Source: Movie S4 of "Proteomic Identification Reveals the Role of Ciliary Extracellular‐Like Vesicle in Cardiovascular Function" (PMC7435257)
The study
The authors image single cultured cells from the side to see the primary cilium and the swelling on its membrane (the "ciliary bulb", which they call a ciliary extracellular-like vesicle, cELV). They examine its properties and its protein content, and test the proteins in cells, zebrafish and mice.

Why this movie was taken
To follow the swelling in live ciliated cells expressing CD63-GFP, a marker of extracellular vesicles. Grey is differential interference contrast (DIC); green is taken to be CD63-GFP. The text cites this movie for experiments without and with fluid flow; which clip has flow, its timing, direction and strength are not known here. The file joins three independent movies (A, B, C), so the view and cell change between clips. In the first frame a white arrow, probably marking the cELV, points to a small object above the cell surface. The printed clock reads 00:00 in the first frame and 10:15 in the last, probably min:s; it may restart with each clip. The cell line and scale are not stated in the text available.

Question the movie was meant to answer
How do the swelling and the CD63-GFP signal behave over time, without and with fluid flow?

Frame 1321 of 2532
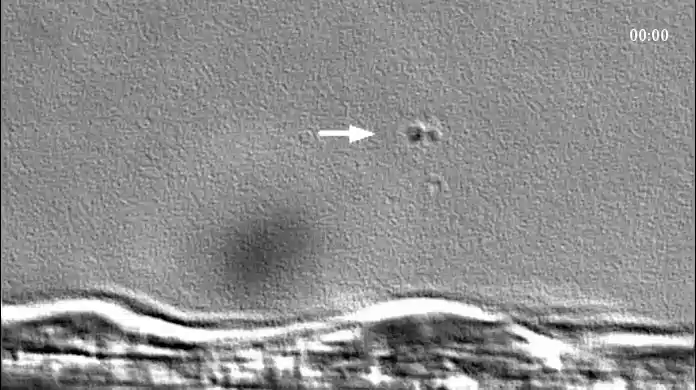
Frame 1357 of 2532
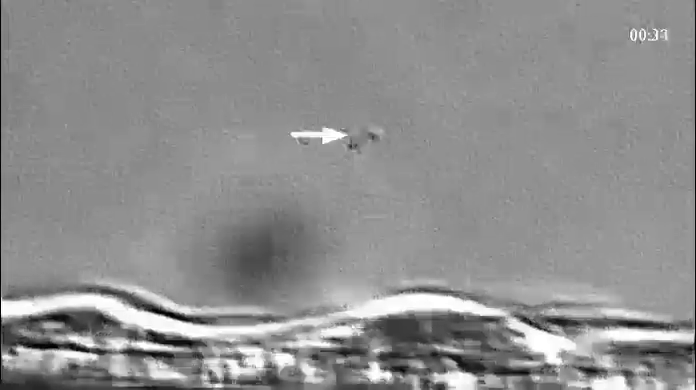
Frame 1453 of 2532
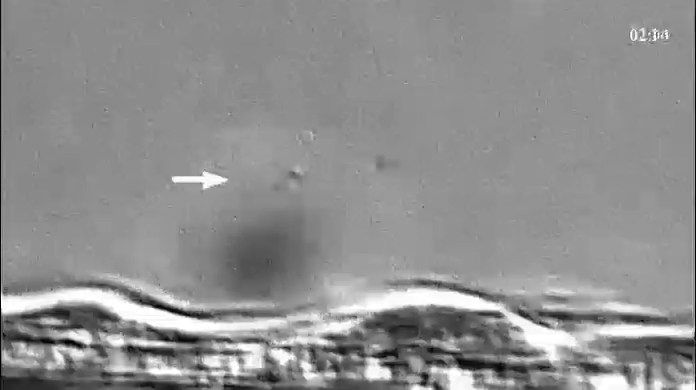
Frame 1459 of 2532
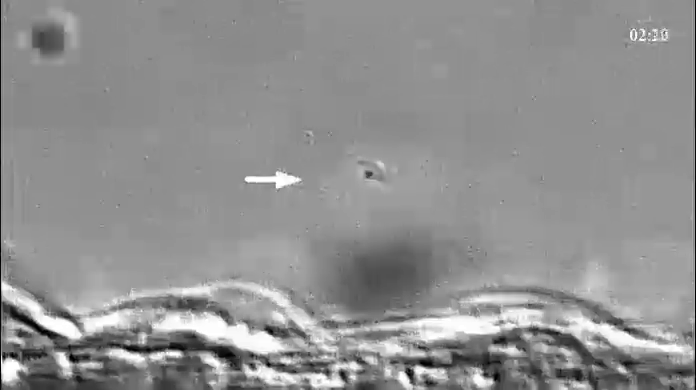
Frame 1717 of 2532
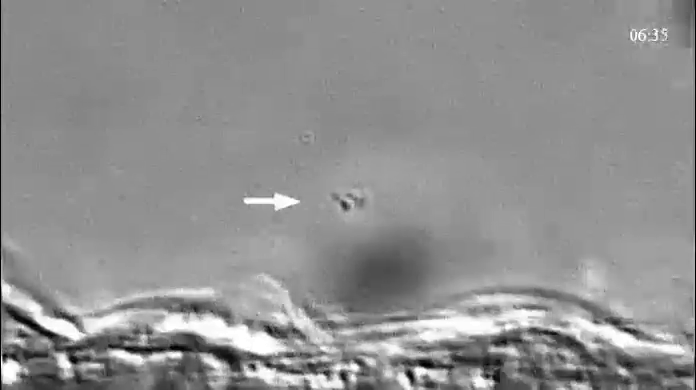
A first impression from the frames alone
The late vertical sinking may be the same tethered swing continuing, followed by departure beyond tether length. The notes treat the body after the view jump as possibly different, and its straight descent as evidence for settling. Rough contact-sheet measurements suggest another reading. The hazy shadow and crests shift together at the jump, as a stage move would produce, while the arrowed body shifts less and stays on the same side of the original crest. Measured from that crest, its distance remains near the earlier arc radius through 09:52, within about 10-20%. A rod already leaning far over from that crest carries its tip almost straight down, so descent need not mean sinking. From about 09:54 the body moves outward past that radius, as a broken tether would allow. This would link the early tethered phase to the late departure and place the break near 09:54.

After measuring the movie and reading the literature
Held body sinks, then flow carries it off
In one clip, a small body above a cell swings as if tethered, sinks almost straight down at a changing distance from its likely base, and is swept away at about 09:54, a release the authors already describe.

The clip shows a small beaded body above kidney-type cells in side view. The question is whether its late sinking is one continuous tethered swing ending in a break at 09:54. Everything below concerns one body in one clip (1 of 1), and two limits come first: the cilium was never resolved in this clip, and the constant-radius test came out against the reader's reading.

The first part of the idea holds. The view change is a stage move over the same cells: a wide strip of cell texture matches at a shift of 99,12 px, with NCC 0.46 against 0.11 for the next peak and at most 0.21 in unrelated clips, while a dust-like ring stays still. The out-of-focus shadow gives a larger shift, 124 px. Before the jump the body moves left and partly back along one path (r=-0.98; circle residual about 2 px; radius about 154 px if hinged at the surface). This suits an elastic tether, though the flow record is not known and other curves were not tested. The hinge is loosely fixed, on the flank of the crest.

The second part does not hold as stated. The body then drops about 70 px with almost no net sideways motion, where a rigid rod should have taken it 20-30 px further left. Its distance falls from 205 to 185 px from the crest, or 176 to 147 px from the fitted hinge, with scatter of 2-3 px on the plateaus. The '10-20%' agreement is weak evidence: about half of tested surface points would pass a 20% test.

A tether is not excluded. Cilia bend in S2 and S8, and the bulb slides along the shaft in S1 and Fig. S1b. Either would shorten the projected distance; which one acts here is untested. The descent also coincides with changes of the neighbouring cell surface from frame 1731, without a sudden loss of deep texture. Slow focus drift or cell change follows.

The departure is clear: the body is at x=342 until frame 2156, at 305 in 2161, and near 60 by 2361, starting at clock 09:54.

The source paper already gives the essential account: its legend says this cELV is released from a cilium by 5 dyn/cm2 shear, slowed at 9:52-9:57. I found no track or descent reported in the parts read. What is left is a description of the path before release, seen once and in 0 of 3 other movies, so interest is low.

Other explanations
(1) Within the tether reading, bending or out-of-plane tilt versus sliding of the bulb along the cilium. Both occur in sister movies. Not separable here; cause untested.
(2) The descent shares a cause with a change in the cell surface (flow step or cell movement). For: the right bump vanishes at frame 1731, the left bulge collapses mainly at 1741-1751, the right edge changes at 1746-1791, and the body falls 202 to 262 over 1726-1786. Deep texture still correlates 0.96-0.98 at 1731-1751 with unchanged high-frequency contrast, so a sudden focus or stage jump is unlikely then. Against: correlation falls to 0.72 and 0.61 by 1901, so slow cell change or focus drift contributes. About 40%; compatible with a tether. One coincidence in one clip.
(3) Free sinking. Against: it then stays about 2 min in one place under stated shear. 5%.
(4) Body stuck to debris or another structure. For: it rests at the edge of the hazy shadow. Against: the earlier arc. 20%.
(5) Different body after the cut (overlaps the others). For: it lies about 20-30 px off the old arc. Against: similar multi-bead look, gap of about 10 s, nearby in the cell frame. 20%.

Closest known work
Nearest: PMC7435257 (source; opened by passages and figures): same event, same time window. Left over: the path before release, the registration of the two views, and the finding that the descent is not constant-radius.
PMC3555858 (opened): cilia under flow show smooth bending, rigid-body rotation and hinged or kinked deflection; no vesicle or breakage.
PMC9438925 (opened by passages): review crediting Mohieldin 2020 with shear-driven ciliary vesicle generation; no trajectory in the passages read.
PMC8077156 (opened by passages): shear used to release ciliary vesicles from endothelial cells; no single-body trajectory in the passages read.
PMC6219037 (abstract only): distal tip excision of cilia in live glioma cells.
PMC6699714 (abstract only): live imaging of whole-cilium shedding.

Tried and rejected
New cell after the jump: rejected by registration with a null. Surface-line profile correlation: ambiguous, not used. First body tracker failed on a cell bulge and the arrow edge; the replacement is guided by the authors' arrow, and y flips near the arrow were removed, so it depends on their identification of the body. Automatic bead tracking in clip B: inner-bead values near 380 px are false; the outer-bead values (95-153 px) are also not trusted; only by-eye readings from a check are used. Rod in averages of clip C: none, though the same display shows it in clip B; averaging could blur a moving cilium. Using the shadow shift (124) instead of the cell shift would make post-jump radii roughly 20 px larger, worsening the match with the early arc (inference). Not run: circle against straight line or other curves for the early path, flow estimate from debris, radius tracking in S1, S2 and S8.

